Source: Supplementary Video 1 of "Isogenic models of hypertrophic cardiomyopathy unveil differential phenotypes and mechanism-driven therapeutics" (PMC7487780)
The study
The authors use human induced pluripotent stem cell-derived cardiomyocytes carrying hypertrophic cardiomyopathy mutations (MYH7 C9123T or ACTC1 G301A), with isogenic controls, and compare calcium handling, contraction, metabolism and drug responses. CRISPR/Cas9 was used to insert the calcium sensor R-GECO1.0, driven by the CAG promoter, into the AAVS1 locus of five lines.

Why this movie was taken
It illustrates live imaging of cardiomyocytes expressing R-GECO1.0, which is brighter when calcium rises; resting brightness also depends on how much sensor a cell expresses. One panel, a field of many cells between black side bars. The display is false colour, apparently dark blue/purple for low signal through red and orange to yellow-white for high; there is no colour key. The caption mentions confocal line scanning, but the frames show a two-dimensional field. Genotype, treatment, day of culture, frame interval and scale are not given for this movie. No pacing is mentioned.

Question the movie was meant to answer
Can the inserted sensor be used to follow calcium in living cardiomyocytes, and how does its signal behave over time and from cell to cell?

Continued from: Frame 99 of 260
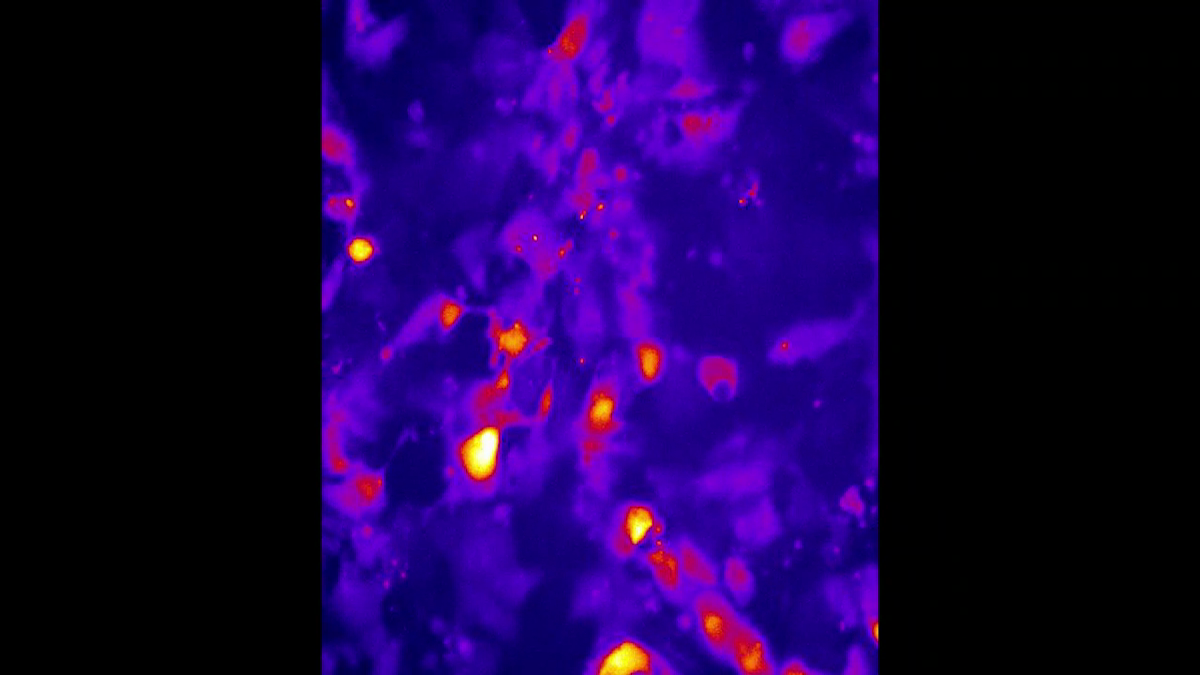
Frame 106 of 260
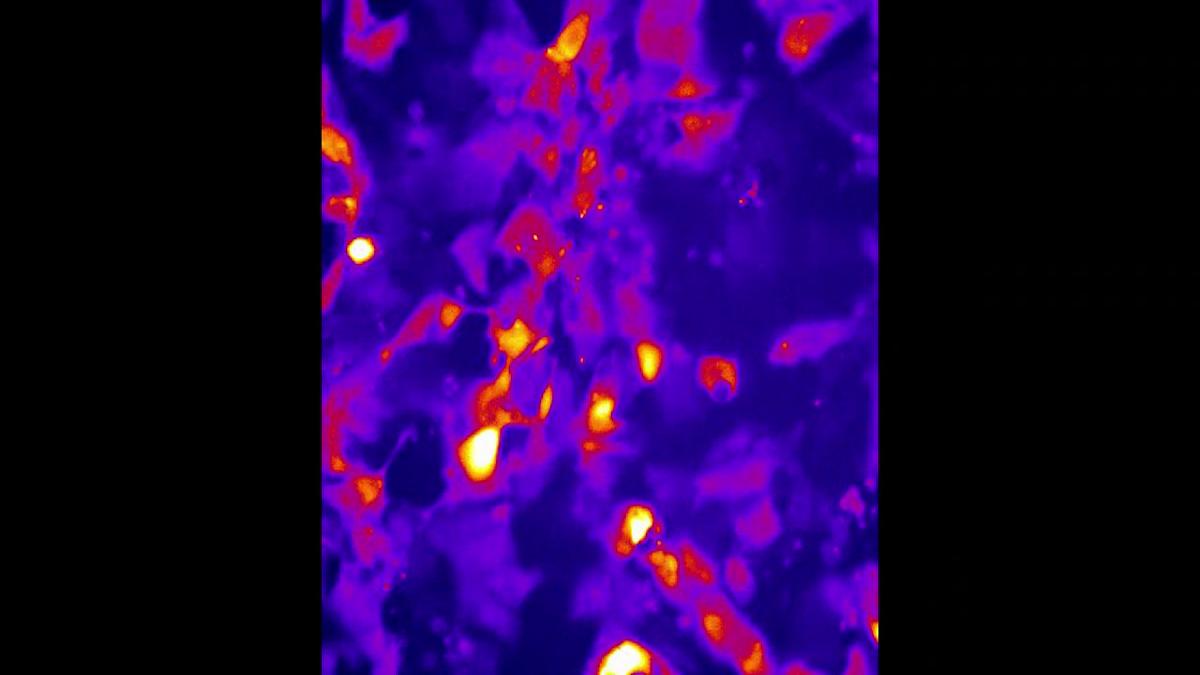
The cardiomyocytes fire a sixth shared beat: R-GECO1.0 is low across most of the field at frame 99 and jumps by frame 101, again within one sampling step. Upstrokes have now been sampled about 15, 20, 20, 15 and 20 frames apart. A steady rhythm of roughly 18 frames, read at five-frame steps, would give this pattern, so the earlier hints of irregular firing need no biological explanation.

The large central cell, left-edge cells and crescent-shaped cell are already dimming by frame 106, probably as SERCA and the exchanger overtake release, while the upper elongated cell is still brightening. This repeated difference further supports a stable delay in that cell's activation or release. The lower elongated group, still raised before the upstroke, brightens and then fades, compatible with an early start. Left of centre, cytoplasm brightens around a nearly unchanged oval core, once more favouring a damped nuclear signal or an overlying unresponsive cell.

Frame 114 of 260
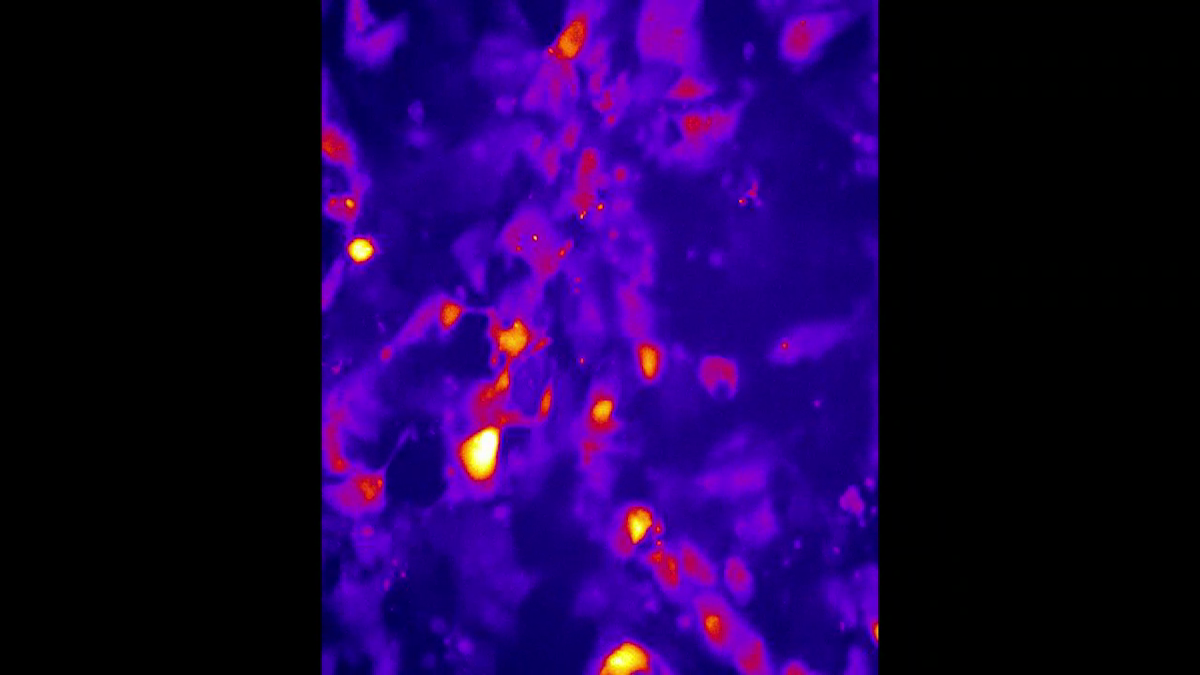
The cardiomyocytes are relaxing from the sixth beat as SERCA and the sodium-calcium exchanger probably lower cytosolic calcium. R-GECO1.0 falls in one sampled step by frame 111; the unchanged signal through frame 114 is probably the same image repeated.

The broad, faint cells at the lower left lose much of their weak signal, while the very bright compact cell above them loses little outside its still-saturated core. That contrast makes stray light from the bright cell an unlikely cause and suggests these faint cells cycle calcium themselves. They could help carry excitation between brighter cells, although coupling is not shown directly.

The upper elongated cell now fades clearly, one step after the large central cell began to dim. In the lower elongated group, an oval core outlasts the surrounding cytoplasm, compatible with slower nuclear clearance or greater thickness.

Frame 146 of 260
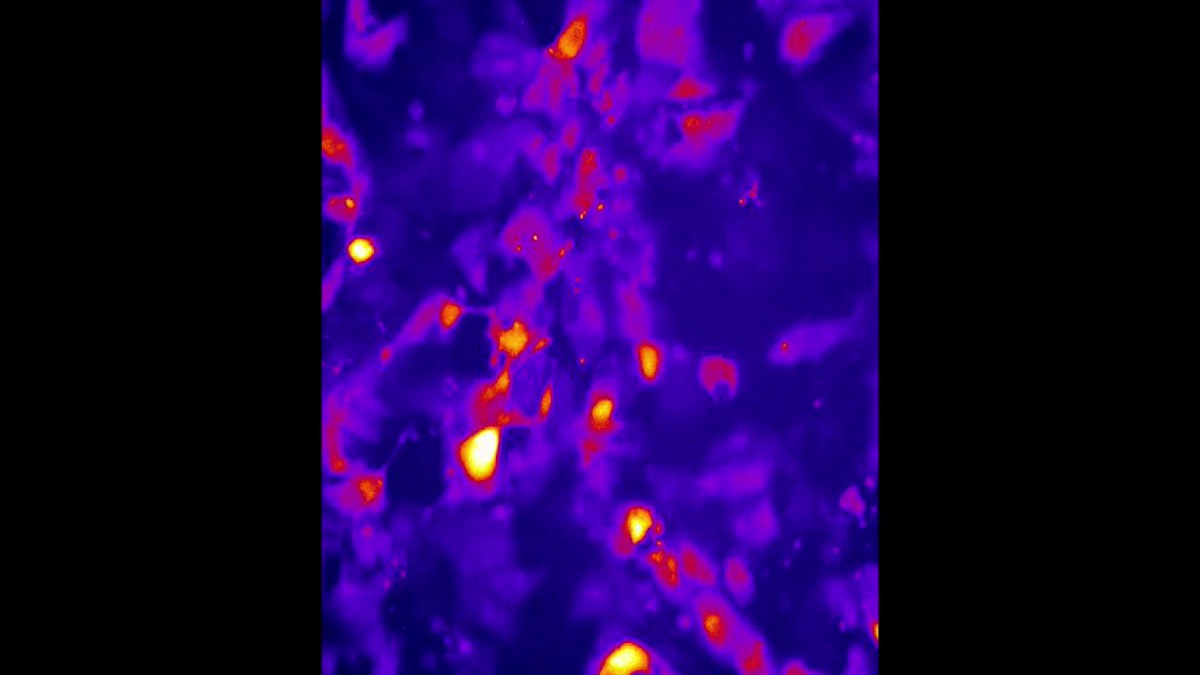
The cardiomyocytes fire two more beats with little change in overall state. By frame 116 the lower elongated group and neighbouring compact cell are already bright while the upper elongated, narrow and round cells are still falling; the whole field is up by frame 121. R-GECO1.0 returns to low diastolic levels by frame 131, jumps across the field by frame 136 and has largely declined by frame 146. The early group leads at frame 116 just as at frame 62, again pointing to an early-activating region. The two field-wide upstrokes come about 20 and then 15 frames apart, as a steady rhythm near 18 frames would give. Signal at frame 146 closely matches frame 114 at a similar phase, with no obvious bleaching or calcium build-up.

Cells again differ in timing. The large central cell dims by frame 141, while the round cell and the narrow cell above the centre brighten further. For the narrow cell this repeats its late peak in beat five, suggesting a stable trait. The round cell's late peak could reflect delayed activation, weaker release-site organisation, or heavy sensor buffering; weak coupling is also possible.

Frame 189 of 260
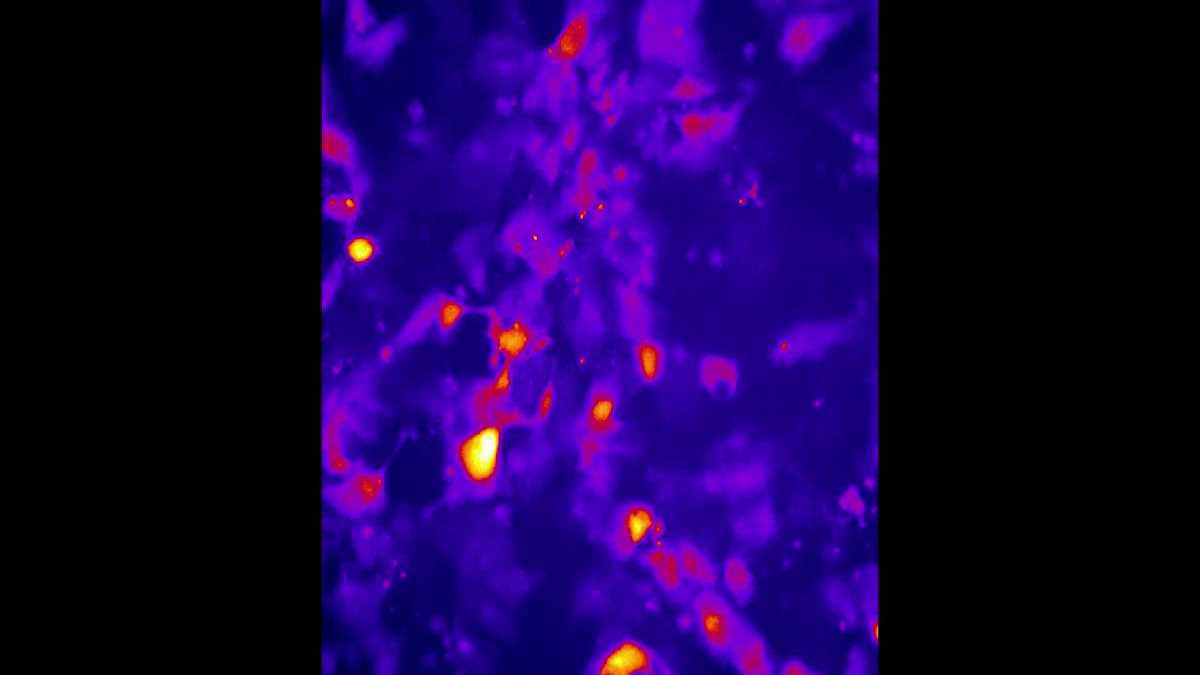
The cardiomyocytes fire two more beats, and the second is caught partway through its spread. At frame 151 most cells are at rest while the lower elongated group has begun to brighten; R-GECO1.0 is up across the field by frame 156 and low again by frame 170. By frame 172 the lower group and neighbouring compact cell are at their peaks, with the crescent-shaped, left-edge and large central cells mostly up. The narrow cell above the centre, the cluster below the upper elongated cell and several upper cells brighten further by frame 177, when the lower group and compact cell are already dimming. This repeats the order of the fourth beat and supports an early-activating region with conduction onward, although independent early firing remains possible.

The round cell barely changes at frame 172 while the left-edge cells beside it are up, then saturates by frame 177 and stays bright through frame 184. Delayed activation, perhaps through weak coupling, now looks likelier than slow release alone, though heavy sensor buffering could hide an early rise.

By frame 187 most cells are near diastolic signal, probably through SERCA and exchanger activity. The two upstrokes are sampled about 20 and 15 frames after the ones before, still compatible with beats about 18 frames apart.

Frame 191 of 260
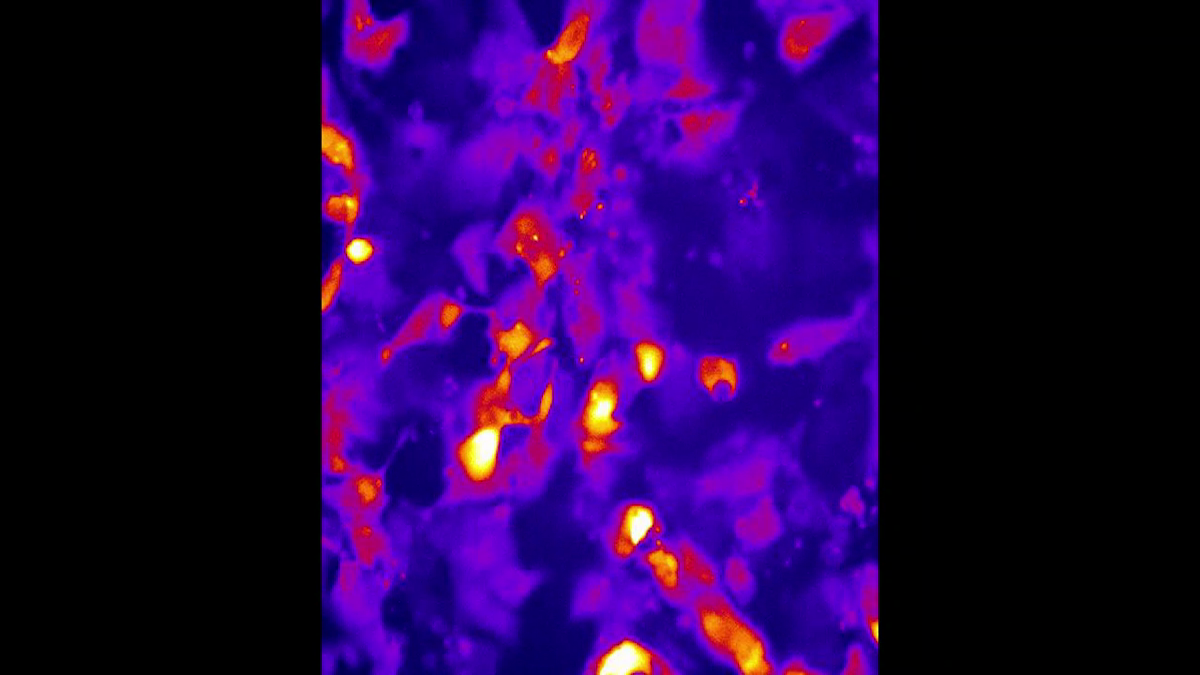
The cardiomyocytes fire another shared beat: R-GECO1.0 rises across most of the field in one sampled step by frame 191, probably as action potentials trigger sarcoplasmic reticulum release. This upstroke comes about 20 frames after the one first seen at frame 172, fitting the roughly 18-frame rhythm.

The thin processes joining the brightest compact cell to its neighbours brighten with the cell bodies while the adjacent gap stays dark, so calcium rises throughout this connected group. That is compatible with electrical coupling but does not prove it. At the lower left, nearly invisible cells become distinct, strengthening the case that they cycle calcium themselves.

The round cell already rises in this first sample, unlike at frame 172. Its delay may therefore vary, or this image may catch a later phase of the spread. The small cell beside the lower elongated group again shows almost no transient.

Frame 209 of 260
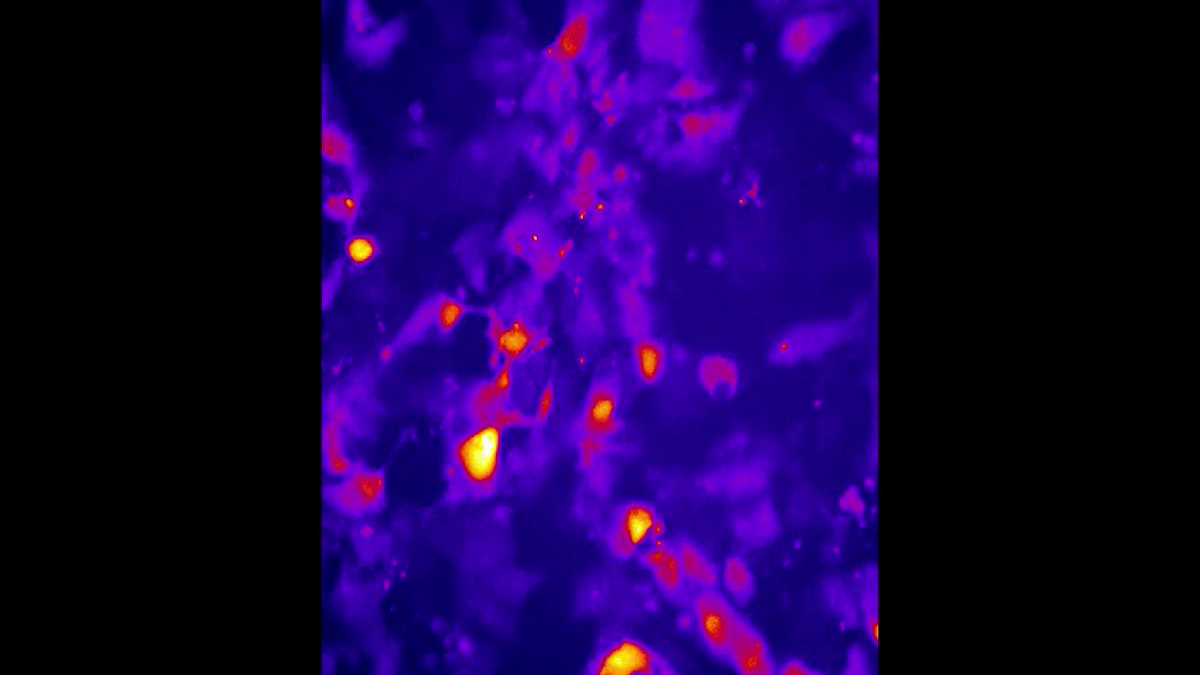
The cardiomyocytes pass through the peak of this beat and relax, probably as SERCA and the sodium-calcium exchanger overtake release. R-GECO1.0 is already falling strongly in the lower elongated group and slightly in the crescent-shaped cell by frame 197, while the round cell and the narrow cell above the centre brighten further. Most of the field then drops by frame 203 and less by frame 206, again slowing towards rest. The round cell leaves saturation last, so its late peak recurs even though it began rising by frame 191; slow release or sensor buffering therefore remains as plausible as delayed activation.

The upper elongated cell again peaks a step after the large central cell, so its late timing has held through many beats. The small cell beside the lower group stays almost unchanged as its neighbours relax. No new upstroke appears by frame 209, 18 frames after the last, so the next beat is due but not late.

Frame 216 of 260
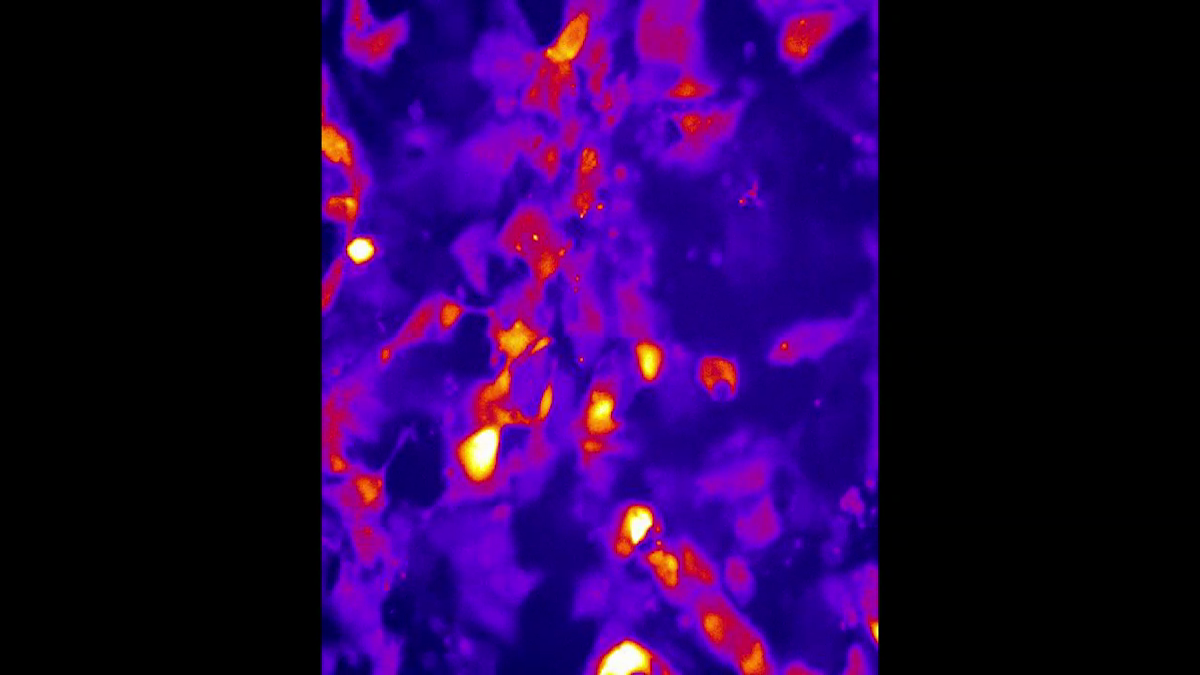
The cardiomyocytes fire the beat that was due, probably through the same action potential-triggered release from the sarcoplasmic reticulum. R-GECO1.0 jumps across the field between frames 209 and 211, about 20 frames after the last sampled upstroke, so the shared rhythm holds.

The large central cell offers a useful control. A punctum inside it stays in place and sharp while the surrounding cytoplasm brightens strongly around and over it, so a large contraction or focus shift is unlikely to create this rise; it supports a real calcium transient.

By frame 216 that cell is dimming, in about the same proportion in its broad body and at its brighter tapered end, so clearance looks uniform along it. The left-edge cells and crescent-shaped cell also begin to fade, probably as SERCA and the exchanger overtake release, while the upper elongated cell brightens further and the round cell stays saturated.

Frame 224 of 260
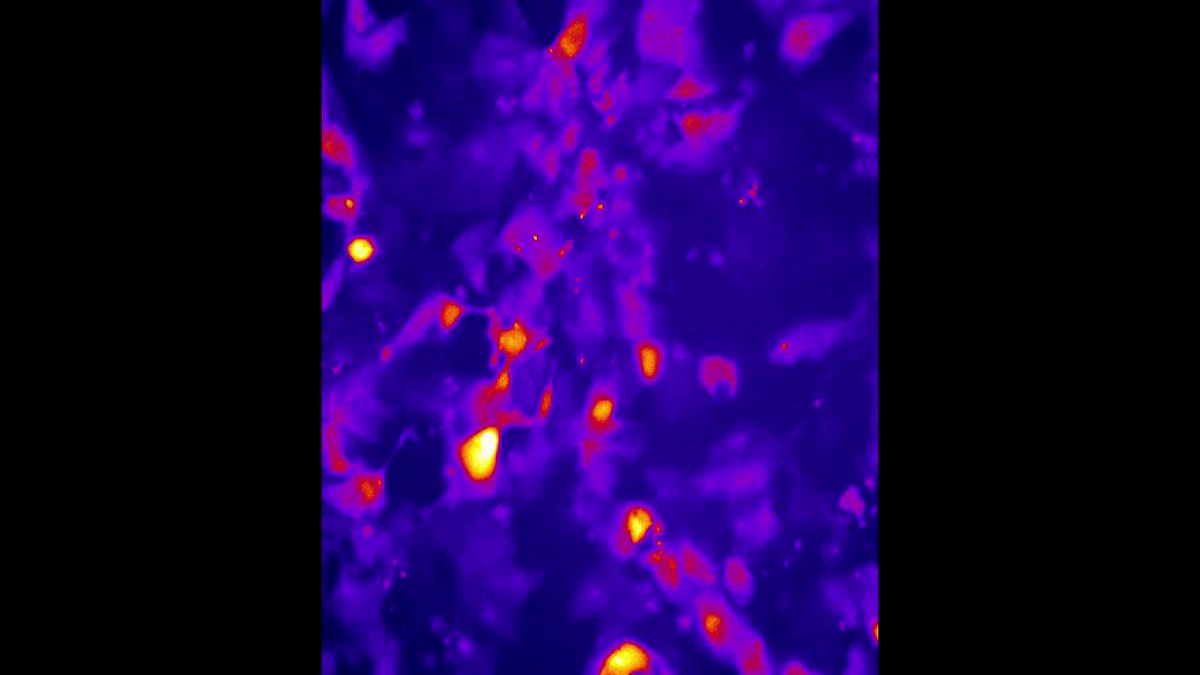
The cardiomyocytes are relaxing from this beat, as SERCA and the sodium-calcium exchanger probably bring cytosolic calcium down again. R-GECO1.0 drops across most of the field in one sampled step by frame 221 and then holds, probably because the same image repeats.

The brightest compact cell now falls partly out of saturation, so its calcium cycles too; saturation had hidden this, and much of its high baseline could be abundant sensor or thick cytoplasm. The processes joining it to its neighbours dim with the cell bodies, so calcium clears throughout this connected group.

At the lower left, one cell loses nearly all its signal while the cell just above keeps a bright core, probably because sensor level, thickness or resting calcium differs. In a left-edge cell, a punctum stands out as the cytoplasm dims, again fitting trapped sensor.

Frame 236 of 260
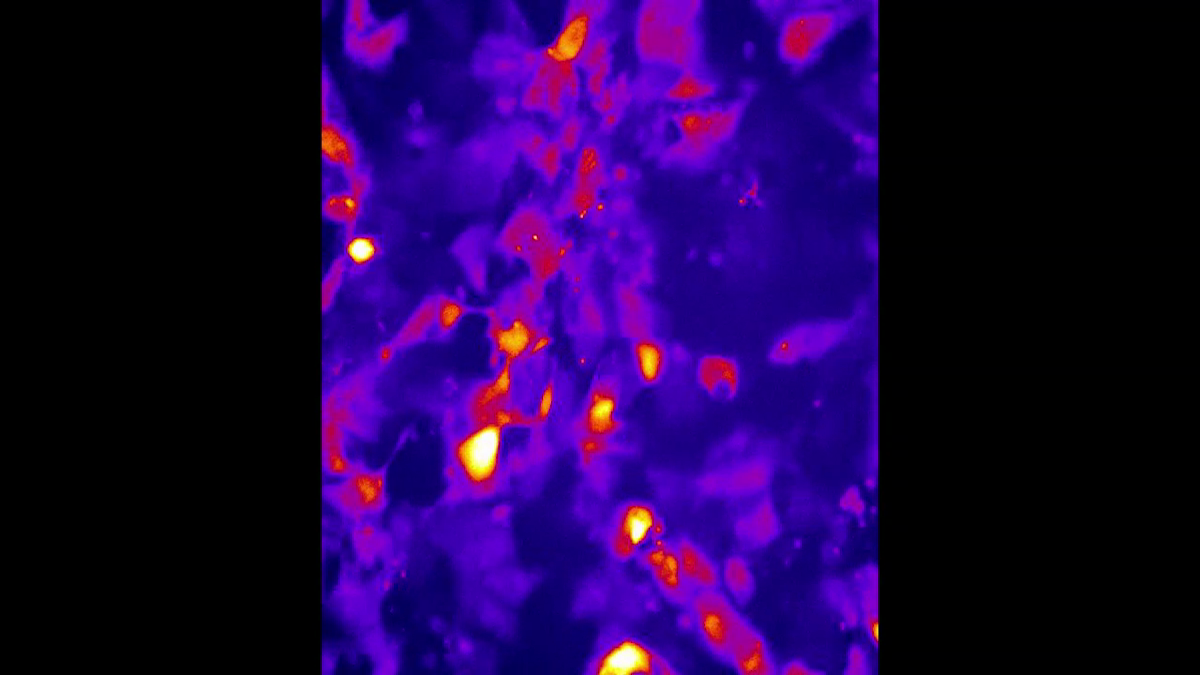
The cardiomyocytes fire another beat, and this one is caught partway through. At frame 226 R-GECO1.0 is already high in the compact cell and lower elongated group, and about two-thirds up in the crescent-shaped cell. The large central cell has risen only partly, and many upper cells have barely risen. By frame 232 those later cells are bright while the lower group is starting to dim. The same order has now been caught several times, so early activation of this region looks repeatable.

The left-edge and large central cells are both about halfway up at frame 226, so no order is resolved between them. Both trail the early group, as expected if excitation reaches them from that side, perhaps partly through faint or out-of-view cells. The round cell does not rise at first, then saturates by frame 232, again favouring delayed activation.

By frame 236 the left-edge, central and crescent cells have dimmed markedly, probably through SERCA and the exchanger, while the upper elongated cell, later to rise, stays near its peak. The 15-frame interval partly reflects this early sampling, so it need not mean faster pacing.

